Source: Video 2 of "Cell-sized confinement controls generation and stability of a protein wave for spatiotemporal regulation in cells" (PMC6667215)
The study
The authors enclose purified E. coli Min proteins in lipid-covered, water-in-oil microdroplets as cell-free mimics of a cell. They test how full confinement, the lipid coat and added macromolecules affect where the proteins localise over time, and compare this with flat membranes and simulations.

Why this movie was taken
It is the comparison for droplets covered with E. coli polar lipid extract. Here the lipid coat is a modified mixture, 85% DOPC and 15% cardiolipin. There are no living cells. The standard mix is 1 µM sfGFP-MinD (green), 1 µM MinE-mCherry (red) and 2.5 mM ATP; no crowding agent is mentioned for this movie. One merged two-colour fluorescence panel, with droplets between glass coverslips. The printed clock runs from 00:00 to 05:00, probably min:s. A white scale bar is shown, but its length is not stated for this movie.

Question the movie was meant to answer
With this lipid coat, where are MinD and MinE in the droplets, and does their distribution change over time or stay the same?

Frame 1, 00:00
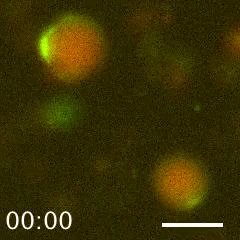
Each droplet is a cell-sized compartment of purified Min proteins, walled by a DOPC/cardiolipin monolayer whose anionic cardiolipin provides binding sites for MinD. From other work, ATP-bound MinD dimerises, inserts its amphipathic helix into the membrane and recruits more MinD. MinE then binds membrane-bound MinD and triggers ATP hydrolysis, releasing MinD to exchange its nucleotide and rebind. In E. coli this cycle produces pole-to-pole oscillation. Here the small closed volume also limits the protein supply, so MinD gathering at one site can deplete the rest. The test is whether this simpler coat, replacing polar lipid extract, supports moving waves or a fixed pattern.

At the start, the system is already polarised. In the largest droplet, sfGFP-MinD is concentrated in a crescent on one side of the membrane. MinE-mCherry fills the lumen and is also raised at the wall within that crescent, as expected if MinD recruits it there. The lower droplet has a weaker patch of MinD with some MinE on one edge, so the caps do not share a direction, which argues against a common outside gradient. A third, blurred droplet gives mainly MinD signal, perhaps a cap seen face-on or a different protein content. One frame cannot separate a stationary cap from a travelling wave or an oscillation caught mid-cycle.

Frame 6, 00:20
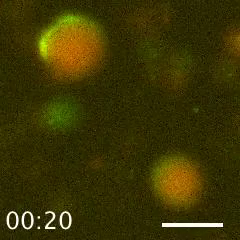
The Min proteins are relocating on the membrane within 20 s, so the earlier possibility of a stationary cap now looks unlikely. In the lower droplet, MinD has left its compact patch and now lies as a fainter, broader arc on roughly the opposite side. The probable cause is MinE-stimulated ATP hydrolysis stripping the old patch, followed by nucleotide exchange and rebinding where membrane-bound MinE is scarce. This fits either a pole-to-pole switch or a wave running around the wall; the steps in between were not sampled.

In the larger droplet, MinD still peaks at its original site, but that peak has shrunk while MinD has spread along the adjoining membrane. Such lengthening on one flank suggests a wave front recruiting MinD ahead of it, and rotation of a rigid cap would not produce it. MinE at the wall has not moved on with it: it is as high as before at the original site, so MinE relative to MinD has risen behind the spreading front, where it would promote release. The two droplets are evidently out of step, as expected if each runs its own reaction.

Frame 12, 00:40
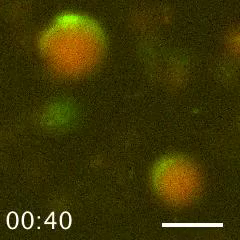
MinD in the larger droplet is now travelling as a wave around the membrane, so the front inferred at 00:20 is confirmed. The MinD peak has moved about a quarter of the circumference into the stretch that held only a weaker MinD arc. The original site has faded, and a new faint arc reaches further along the wall in the same direction. MinD is probably recruiting more MinD at the front while MinE strips it from the rear. The fading rear has relatively more MinE-mCherry signal than the fresh peak, a hint of MinE enrichment there as in waves on flat membranes, although overall dimming of MinD could also contribute.

In the lower droplet, MinD is accumulating where its faint arc had formed. The arc has brightened and sharpened while the opposite side has lost MinD signal, as expected if a limited MinD pool is gathering at one site. This droplet could still be oscillating between poles or carrying a slower wave.

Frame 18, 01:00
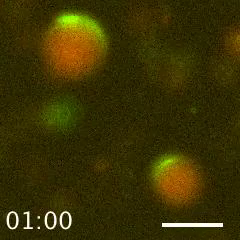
MinD in the larger droplet keeps advancing by growing at the front and detaching at the rear, while its peak has hardly moved in this interval. The faint arc ahead has become a bright band reaching further along the wall in the same direction, and the old rear site has lost its remaining MinD. The cap now rises gradually from its leading tip and ends abruptly just behind the peak. MinD waves on flat membranes have this profile, with slow cooperative recruitment in front and rapid MinE-driven release behind (PMC3854456). MinE is now raised at the wall along much of the cap, closely matching MinD, so in this interval it is not clearly concentrated at the rear edge.

In the lower droplet, MinD has condensed further into a brighter cap with some MinE at the same site, and its peak has shifted a short way along the wall. Such sideways drift favours a travelling wave over a strict pole-to-pole switch, though one small step cannot settle it. Both lumens remain MinE-rich, and the two droplets still have separate phases.

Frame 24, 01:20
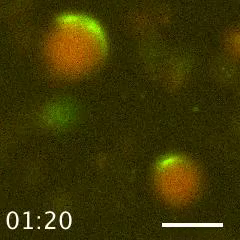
The MinD wave in the larger droplet moves on by building a new peak ahead of the old one. The faint leading arc at 01:00 is now the densest MinD site, about a seventh of the circumference further on, and its tip reaches further along the wall. The former peak has dimmed while its rear edge has barely retreated, so MinD is thinning there before the edge pulls back. Wall MinE is still highest at that former peak, so the dimming site carries more MinE per MinD than the new one. This suggests local recruitment ahead and MinE-driven release behind rather than a cap sliding as a unit. The profile is now two-humped, so the steep rear seen at 01:00 is not a constant shape.

In the lower droplet, MinD has cleared from one flank of the cap while the peak brightened, shifting slightly further the same way, with a weak arc on the leading side. This asymmetric trimming probably marks the rear of a wave, further weakening the pole-to-pole reading. MinE is raised at this cap too.

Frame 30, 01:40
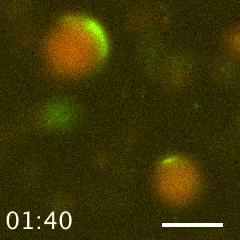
MinE-driven release has now caught up with the rear of the wave in the larger droplet. The trailing MinD hump seen at 01:20 has almost gone, leaving a thin remnant, while the leading hump stays dense and MinD builds up along the wall ahead of it. The cap is again single-peaked with a steep rear, so the two humps were probably a brief stage of handover: MinD lost behind rebinds in front, drawn from the shared lumen.

In the lower droplet, MinD is detaching faster than it binds in this plane. The cap has shrunk and dimmed, mostly from the flank already being trimmed, so its centre has edged slightly further along the wall, and no new site is visible. The lumen's signal has shifted toward MinD, consistent with MinD being released into solution. Continued trimming of the same flank still fits the rear of a wave, but with nothing growing ahead a pole switch is possible again, as is a wave leaving the focal plane.

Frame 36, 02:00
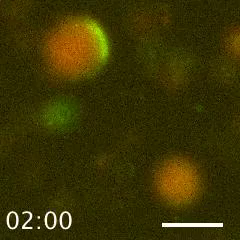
MinD has now left the visible wall of the lower droplet: its cap is gone, and the lumen's signal has shifted further toward MinD. MinE-driven release has probably outrun rebinding, returning some MinD to solution, where it must exchange ADP for ATP before it can bind again. The droplet's total MinD signal in this image has also fallen by about a quarter since 01:20, which release into a closed lumen need not cause. Some MinD may therefore sit on membrane above or below the focal plane. A very faint MinD tint on the wall roughly opposite the lost cap may be a new site forming. A pole switch would look like this, but so would a wave on a tilted path that left the plane.

In the larger droplet, the MinD wave keeps its direction. The thin trailing remnant has gone, the former peak has dimmed, and the densest MinD now lies a little further along the wall, with a weak arc beyond it. The band is dimmer and more even, so less MinD is bound in this plane: release may be temporarily exceeding recruitment, or some MinD may have moved out of focus.

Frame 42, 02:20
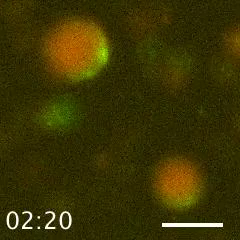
MinD in the lower droplet is rebinding on the wall roughly opposite its lost cap, so the faint tint at 02:00 was probably a real new site. The lumen's signal has shifted back toward MinE-mCherry as this MinD arc appears, consistent with MinD released earlier recharging with ATP and leaving solution for the membrane. The wall that lay ahead of the drifting cap has stayed free of MinD, so MinD did not reach the far side along it in this plane. A pole switch through the lumen explains that, and so does a wave passing over the part of the droplet out of focus. The partial recovery of total MinD signal as the arc grows suits a return into focus.

In the larger droplet, the MinD wave keeps its direction: MinD has largely cleared from the rear half of the band, leaving a compact peak about a ninth of the circumference further on, and the weak leading arc has grown into a second patch. MinE is raised at the wall behind that peak, where MinD is clearing. The two-humped profile of 01:20 has thus recurred, suggesting that the wave advances by repeated local handover, with MinD recruited ahead while MinE-driven release clears the rear.

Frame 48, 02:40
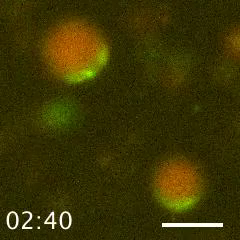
MinD in the larger droplet has completed another handover. The second patch seen at 02:20 is now the densest MinD site, about an eighth of the circumference beyond the old peak, and a new MinD arc extends further along the wall in the same direction. The old peak has dimmed but still holds MinD, and wall MinE is highest there, so recruitment ahead again precedes MinE-driven release behind. This repeats the step of 01:20 in direction and roughly in size, which supports a sustained wave. The total MinD on the wall in this plane has not recovered since 02:00, yet the wave keeps moving, so the lower signal does not mark a failing reaction.

In the lower droplet, MinD has built the faint arc into a bright, well-defined cap. It has grown mainly on one flank, so its centre has moved about a twentieth of the circumference along the wall, in the same sense as the earlier cap drifted. Growth biased to one side suggests a wave front rather than a cap fixed at a pole, though the far-side reappearance at 02:20 still allows a switch. The arcs beginning at about 00:20 and 02:20 on opposite sides are 2 min apart; a return to the first side would show the full cycle.

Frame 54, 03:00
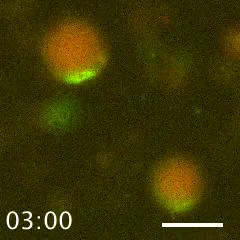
MinE-driven release has again cleared the rear of the MinD wave in the larger droplet. The dimmed old peak is reduced to a thin trace, while the peak and the arc ahead of it have filled into one dense, fairly even MinD band. The band's leading tip has barely moved, so MinD is building up behind the front, probably fed in part by MinD freed from the rear. The same clean-up followed the 01:20 handover, so this wave seems to alternate between extending and consolidating.

In the lower droplet, MinD has started to leave the cap, and the lumen's signal has shifted toward MinD, as before the last disappearance. The loss is one-sided: the trailing flank and the peak have dimmed, while a faint MinD arc has spread along the wall beyond the other flank. Loss behind with weak binding ahead favours a travelling wave here over a cap dissolving in place, though the arc is too faint to be called a front. No MinD cap is yet resolved on the opposite wall. This cap is declining sooner after its appearance than the previous one did, so the 2 min between onsets may not be constant.

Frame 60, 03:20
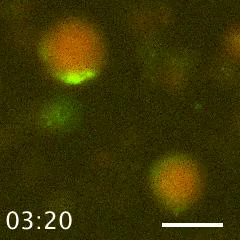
MinD in the larger droplet is starting its next step while its main band consolidates. The trailing trace has vanished, as expected from MinE-driven release, and total wall MinD in this plane is rising again. Within the band, MinD is now densest in the leading half and has thinned toward the rear. A faint MinD patch has also appeared about a quarter of the circumference ahead, separated from the band by wall with less MinD. The patch is only slightly brighter than that wall, so it may be new binding from the lumen at a MinE-poor site, or simply the brightest part of a weak, continuous front.

In the lower droplet, MinD has almost cleared from its cap, leaving a small remnant. A faint, broad MinD arc now runs from that remnant along one side of the wall to the far wall, near the side that lost its cap at 02:00. The other side of the wall holds much less MinD. A continuous one-sided link is what a travelling wave would leave, and it weakens the reading of a direct switch between poles. The return comes about 1 min after the last onset, so the two halves of the cycle look unequal.

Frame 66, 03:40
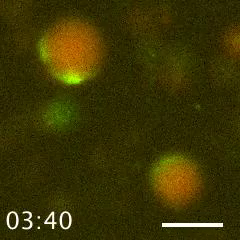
The MinD wave in the larger droplet is handing over to a new site for a third time. The faint patch ahead at 03:20 has grown into a distinct arc, while MinD has cleared from the rear part of the old band, leaving a compact peak and a weak trailing trace. That peak has not moved, so MinD is again being redistributed by loss behind and binding ahead. Wall MinE remains high at the old peak. Only weak MinD signal spans the wall between peak and arc, which could mean seeding from the lumen, although low-density spreading along the membrane could link them.

In the lower droplet, MinD has returned to the side it occupied at 00:40: the last remnant of the opposite cap is gone, and the broad arc has become brighter and better defined. The lumen's signal has shifted back toward MinE-mCherry, consistent with MinD leaving solution. This return passes the test set at 02:40 and shows a repeating cycle, with roughly 3 min between successive onsets on this side. MinD passed between the two sides along one stretch of wall and never along the other in this plane, which fits a one-way wave on a tilted path at least as well as pole-to-pole oscillation. One cycle cannot establish a stable period.

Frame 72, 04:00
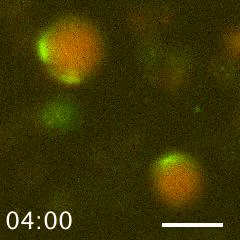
MinD in the larger droplet has completed its third handover. The new site ahead has become the densest patch, while the old one has faded almost in place. The step covers about a quarter of the circumference, longer than the earlier steps, and the wall between still holds little MinD. That stretch has stayed dim while MinD built up on both sides of it, so it may bind MinD poorly or lie out of focus, and the gap cannot establish seeding from the lumen. The direction of travel is unchanged. The fading patch keeps much of its wall MinE, with far more MinE per MinD than the fresh site. This places MinE at the rear membrane, where it would trigger MinD release, as in waves on flat membranes.

In the lower droplet, MinD has condensed from a broad arc into a bright cap, clearing from one flank and extending along the other. The cap on this side sharpened and drifted in the same sense around 01:00, so the cycle repeats in detail. The drift favours a wave that moves around the droplet, although a pole-to-pole oscillation with some rotation of each cap is not excluded.

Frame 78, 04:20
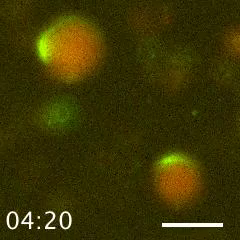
The MinD wave in the larger droplet has come round to where it started: its dense crescent matches the one at 00:00 in place and shape, so one lap takes a little over 4 min. MinE-driven release has nearly cleared the old site, which keeps a trace of MinD and relatively more MinE. The patch ahead has become denser and has hardly moved, the same consolidation that followed the earlier handovers. The freed MinD probably recharges with ATP and joins the surviving patch, where bound MinD favours further binding. A weak MinD arc now runs from this patch along the next stretch of wall in the same direction, joined to the peak, so edge spreading along the membrane is likely here.

In the lower droplet, MinD is still accumulating: the cap has become somewhat denser, MinE is raised at the wall within it, and the lumen's signal has shifted further toward MinE-mCherry, consistent with MinD leaving solution. Its drift has nearly stopped, and the opposite wall holds no resolved MinD, so the cap seems near its maximum.

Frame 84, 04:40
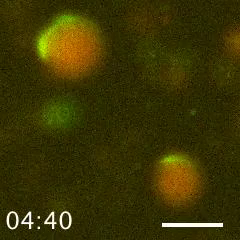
MinD in the larger droplet has started its fourth handover and is repeating the first lap. The weak leading arc at 04:20 has grown into a second patch, while the existing peak has dimmed, its rear edge has pulled forward, and the last trace at the older site has gone. MinD spans the wall between the two patches as a continuous band, as it did when the wave left this same site at 00:20. This step probably involves cooperative recruitment along the membrane, with the supply still coming through the lumen from MinD released behind. Wall MinE is still highest at the dimming peak.

In the lower droplet, MinE-driven release now exceeds recruitment in this plane. The cap has thinned and dimmed, losing most MinD from its trailing flank, and the lumen's signal has shifted back toward MinD, so the cap did peak near 04:20. Onset, peak and decline on this side each recur about 3 min after their first occurrence, which supports a regular cycle more strongly than the onset alone did. It does not decide between a switch and a wave. No successor cap is resolved opposite yet.

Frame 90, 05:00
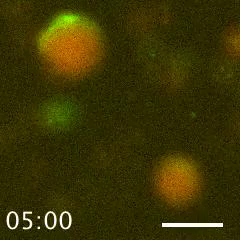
MinD in the larger droplet has completed its fourth handover. The patch ahead is now the densest MinD site, about a fifth of the circumference on, at the same place as at 00:40, while the old peak has dimmed to a trailing arc still joined to it. Wall MinE is highest along that trailing arc rather than at the new MinD peak, as at 01:20 and 04:00. MinE probably lingers there on the membrane, stimulating MinD release.

In the lower droplet, MinE-driven release has removed the resolved cap, and the lumen's signal has shifted further toward MinD, consistent with some MinD back in solution. Only a diffuse MinD tint remains, displaced onward in the direction of drift, with no successor opposite. The droplet's total MinD signal has again fallen, as at 02:00, so this disappearance also recurs after about 3 min and may again include MinD leaving the plane of focus.

With this coat, MinD keeps relocating, and MinE both fills the lumen and follows MinD at the wall. One droplet sustains a one-way wave; the other repeats a regular cycle that could be a wave on a tilted path or a pole-to-pole oscillation.

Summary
MinD and MinE sustain moving patterns on a DOPC/cardiolipin coat. From other work, ATP-bound MinD binds the membrane cooperatively, and MinE stimulates hydrolysis, releasing MinD to recharge and rebind. The movie shows where both proteins gather, but not these reactions.

In the larger droplet, a MinD crescent starts on one side at 00:00, spreads along one flank by 00:20 and then travels one way around the wall. It often advances in steps, with a new patch growing ahead while the old one fades (01:20, 02:40, 04:00, 05:00). The pattern of 00:00 returns at 04:20, so one circuit takes about 4 min 20 s. MinE is also raised at the wall within the crescent, centred on average about 10° behind MinD around the wall.

In the lower droplet, MinD occupies one side at 00:00, the opposite side around 01:20, roughly the first side again at 02:40 and the opposite side from 03:40 to 04:40. Each cap drifts in the same sense. The cap is lost around 02:00 and 05:00, while the lumen's signal shifts toward MinD and the total MinD signal in this image falls. The cycle takes about 3 min. It may be a wave whose path is tilted out of the plane, or a pole-to-pole oscillation.

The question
The movie answers clearly that the distribution changes with time. MinD concentrates at the droplet wall in crescents or caps, and their positions change throughout. The frames at 00:00, 01:20, 02:40, 04:00 and 05:00 show the travelling wave in the larger droplet; those at 00:00, 01:20, 02:40 and 03:40 show side-switching in the lower one.

MinE-mCherry fills the lumens throughout and is also present at the wall where MinD is, about as bright there as in the lumen. It trails the MinD wave in the larger droplet. Leakage of MinD signal into the MinE channel could add to this wall signal, but would not by itself make it lag.

By contrast, the clear droplets in the companion Video 1 keep both proteins around the whole wall, with almost no change over 10 min. The lower droplet's mode is uncertain, because a single image every 20 s can miss MinD out of focus, and only two droplets are readable here.

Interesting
1. Wall MinE lags MinD: at all 16 time points the rear half of the larger droplet's wave has more MinE per MinD than the front half. MinE may linger on the membrane and drive release, as described for flat-membrane waves (PMC3854456). Confidence in the lag is high, in its cause moderate. A MinE mutant defective in membrane binding could test it.

2. The lower droplet's mode is open. MinD crosses between its sides along one stretch of wall and never along the other in view, which leans toward a tilted one-way wave. Both travelling and standing waves occur in Min droplets, and the MinE concentration affects which one dominates (PMC9177070). Confidence is low; three-dimensional imaging of many droplets with measured protein content would help.

3. The stepwise handover may be partly set by the wall. A stretch that looked like a gap at 03:20–04:00 never became bright in the whole movie, and MinD peaked at the same two sites on both laps. Those stretches may bind MinD poorly or lie out of focus, so seeding of new patches from the lumen is not shown. Confidence is moderate; labelling the lipid coat and photobleaching MinD ahead of the wave could test it.

